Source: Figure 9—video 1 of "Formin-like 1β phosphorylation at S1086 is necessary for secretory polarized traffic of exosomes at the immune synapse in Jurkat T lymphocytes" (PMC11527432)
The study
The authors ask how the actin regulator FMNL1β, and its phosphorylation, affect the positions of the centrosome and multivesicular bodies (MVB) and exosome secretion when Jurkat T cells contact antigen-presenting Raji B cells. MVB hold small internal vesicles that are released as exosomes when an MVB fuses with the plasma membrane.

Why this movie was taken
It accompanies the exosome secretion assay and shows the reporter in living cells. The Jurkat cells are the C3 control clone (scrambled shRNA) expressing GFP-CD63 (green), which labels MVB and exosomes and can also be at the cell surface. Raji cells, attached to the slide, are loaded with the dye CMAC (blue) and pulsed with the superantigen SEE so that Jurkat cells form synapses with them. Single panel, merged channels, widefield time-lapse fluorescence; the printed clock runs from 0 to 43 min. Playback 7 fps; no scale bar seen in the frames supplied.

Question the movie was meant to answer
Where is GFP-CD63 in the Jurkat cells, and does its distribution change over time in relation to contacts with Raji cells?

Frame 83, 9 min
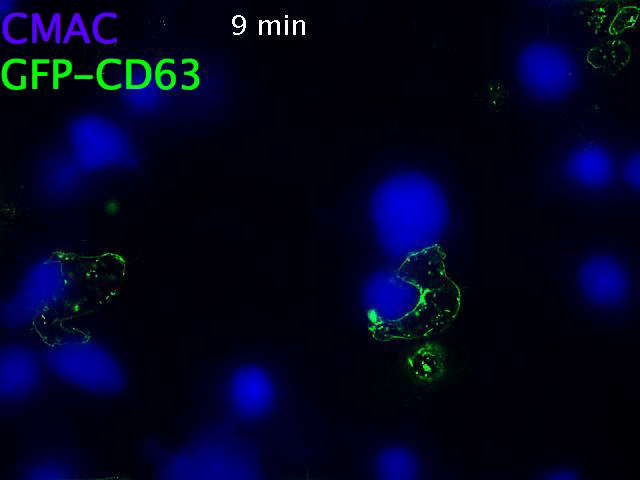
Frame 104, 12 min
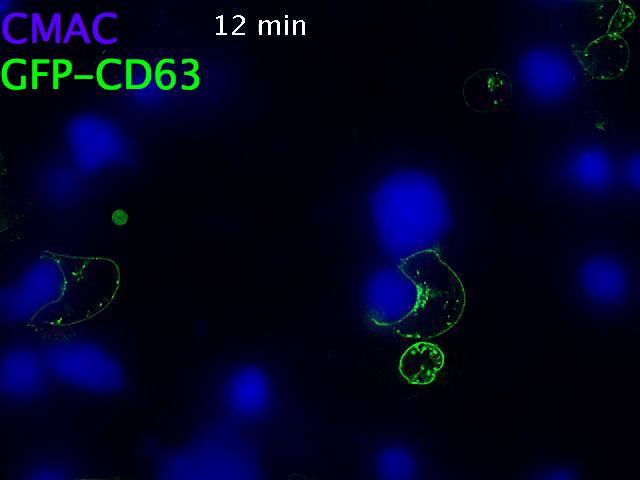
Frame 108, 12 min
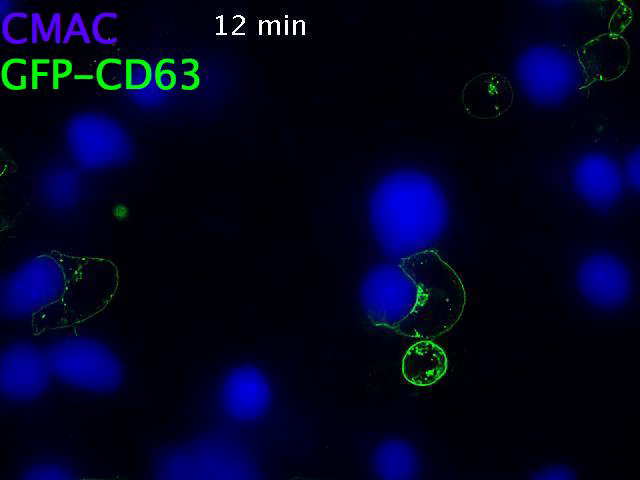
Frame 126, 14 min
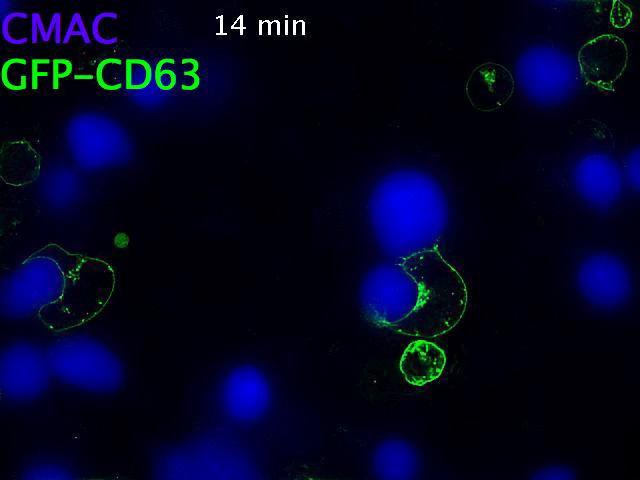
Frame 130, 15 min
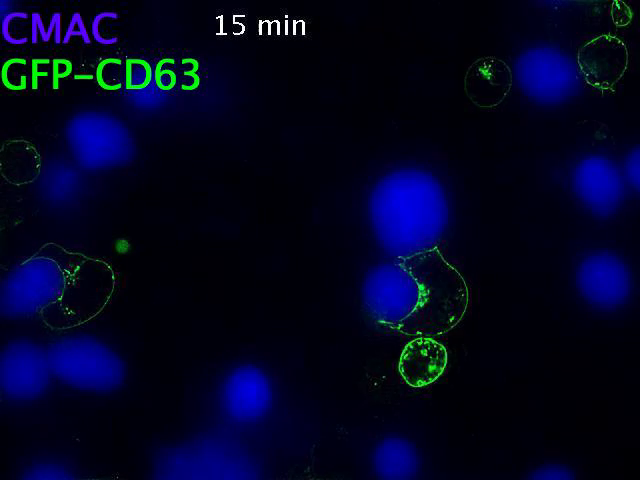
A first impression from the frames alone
A large persistent CD63 accumulation sits at the distal rim of the synapse, not its centre. CD63 becomes very dense at the lower sheet's tip at 9-11 min and again from 17 to 43 min, in late views the densest patch in the cell. Exosome secretion is expected at the central synapse, so a lasting pool at the advancing rim is not explained by centrosome docking. It coexists with the central pool and is seen in several sections. In mid-cell views (6-8 and 12-16 min) much of the signal there is a diffuse haze over the Raji flank rather than puncta, which could be membrane seen face on, captured secreted vesicles on the Raji surface, or folded sheets.

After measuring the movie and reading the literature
Second CD63 pool at a T-cell contact's rim
In one T cell (of three engaged cells looked at) a bright patch of the vesicle marker CD63 sits at the far edge of its grip on a target cell as well as at the centre, and its apparent disappearance and return follow the focus of the microscope.

The tests that would decide the biology (membrane dye, actin, surface or pH-sensitive CD63, z stack) cannot be run on this movie. What follows is one cell.

A Jurkat cell wraps a Raji cell with a lower sheet. CD63 lies at the centre of the contact and in a dense patch at the sheet's far tip. By peak brightness the patch exceeds the centre in 5 of 5 distinct images at about 9-11 min and 50 of 54 from 17 min. By mean brightness it does so in only 0 of 5 and 33 of 54. So a bright compact patch is real; a larger total pool than the centre is not established before the late views.

The reported time course is not reliable. Between frames 44 and 185, patch share follows section height, read from a free neighbouring cell (rho -0.90, unchanged with time held fixed), with no clear time trend once focus is fixed. The 12-16 min gap and the haze are most simply focus, and ruffles were at this corner by about 4 min. Later, share rises even with focus held fixed (0.85, frames 194-297), but absolute signal only weakly (0.44); my first statement of growth was too strong.

In low sections the patch is puncta, loops and bars beside fine protrusions, and brighter than a single membrane edge. The left engaged cell also has bright corners, each above its body in 16-18 of 18 images from frame 300, including one away from any Raji cell. The third engaged cell has no bright tip. I favour a crowded, folded lamellar rim of CD63-bearing membrane with some MVB. That cause is inferred. A second docking or retention site remains possible at about 15%; no release was seen, and images 30 s apart could not show fusion.

The paper's legend and the figures opened (4, its supplements 1, 2 and 4, 9, 10) do not describe the rim pool; the polarisation index gives one position per cell and would hide it. One fixed Control cell shows CD63 to one side of the interface, but two of the other examples do so too, less strongly.

The nearest paper opened shows CD63 gathering at Jurkat contact extensions in virological synapses. Non-central, centrosome-independent granule fusion is also known in CTL, so a non-central pool is not unexpected. What is left as new is its long stay at the far rim in one superantigen synapse.

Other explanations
1. Stable second docking or release site at the rim, or released vesicles held there (about 15%). For: fixed position over 26 min; share rises at fixed focus; late pattern is stable (correlation five images apart 0.69; centre 0.59; cytoplasm 0.37). Against: the earlier block goes the other way (0.41; centre 0.54); absolute growth is weak; corners without a target are bright too; fusion cannot be scored at about 30 s per image. No release was seen. Untested.
2. Intact MVB gathered in the lamella (about 20%). For: punctate elements, and scattered MVB along the sheet. Against: much of the patch is continuous bars or loops. Untested without a membrane marker.
3. Focus or display alone (about 5%). It explains the gap, the haze and part of the late ranking. It does not explain a patch peak above the centre in 5 of 5 images at frames 78-98 and 7 of 10 at frames 147-185, with the central pool visible; but by box mean the early comparison is 0 of 5.
4. Haze as membrane face on or captured vesicles: not excluded, not needed. Haze lies at the patch's position in higher sections, as out-of-focus light would.

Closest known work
Nearest opened: PMC9587459 (opened). Same: live CD63 fusion in Jurkat contacts, gathering at contact extensions, 7 of 7 contacts, later on the acceptor side. Differs: HIV virological synapse, minutes, viral cargo. Left as new: a lasting (26 min) CD63 pool at the far rim beside a central pool in a superantigen synapse, in one cell.
PMC9184626 (opened; opening section and passages): lytic granules fuse in integrin-defined subdomains and the centrosome is dispensable for synaptic secretion. Same: non-central, centrosome-independent secretion. Differs: CTL granules with fusion measured; here no fusion is seen.
PMC4707441 (opened, passages): CD82 at the peripheral SMAC, CD81 at the central SMAC; not CD63.
PMC9203538 (opened, passages): CD63+ trans-synaptic vesicles captured on beads; no rim pool in the passages.
PMC6499072 (opened, passages): same reporter system; surface CD63 from MVB degranulation.
PMC6748831 and PMC12203959: search summaries only; synaptic ectosomes, and tetraspanins in curved structures and retraction fibres.

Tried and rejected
Adverse or failed: box mean does not favour the patch (33 of 54; 0 of 5 early). My earlier "growth at constant focus" was overstated: focus drifted in that block, and absolute growth weakens to 0.44 after correction. Angular-sector fractions missed the patch and were discarded. A high-frequency haze measure did not follow focus in frames 44-185 (rho 0.03). Pattern-turnover rankings reversed between blocks, so they decide nothing. The searches surfaced no paper on a lasting rim CD63 pool; this is a limited search.

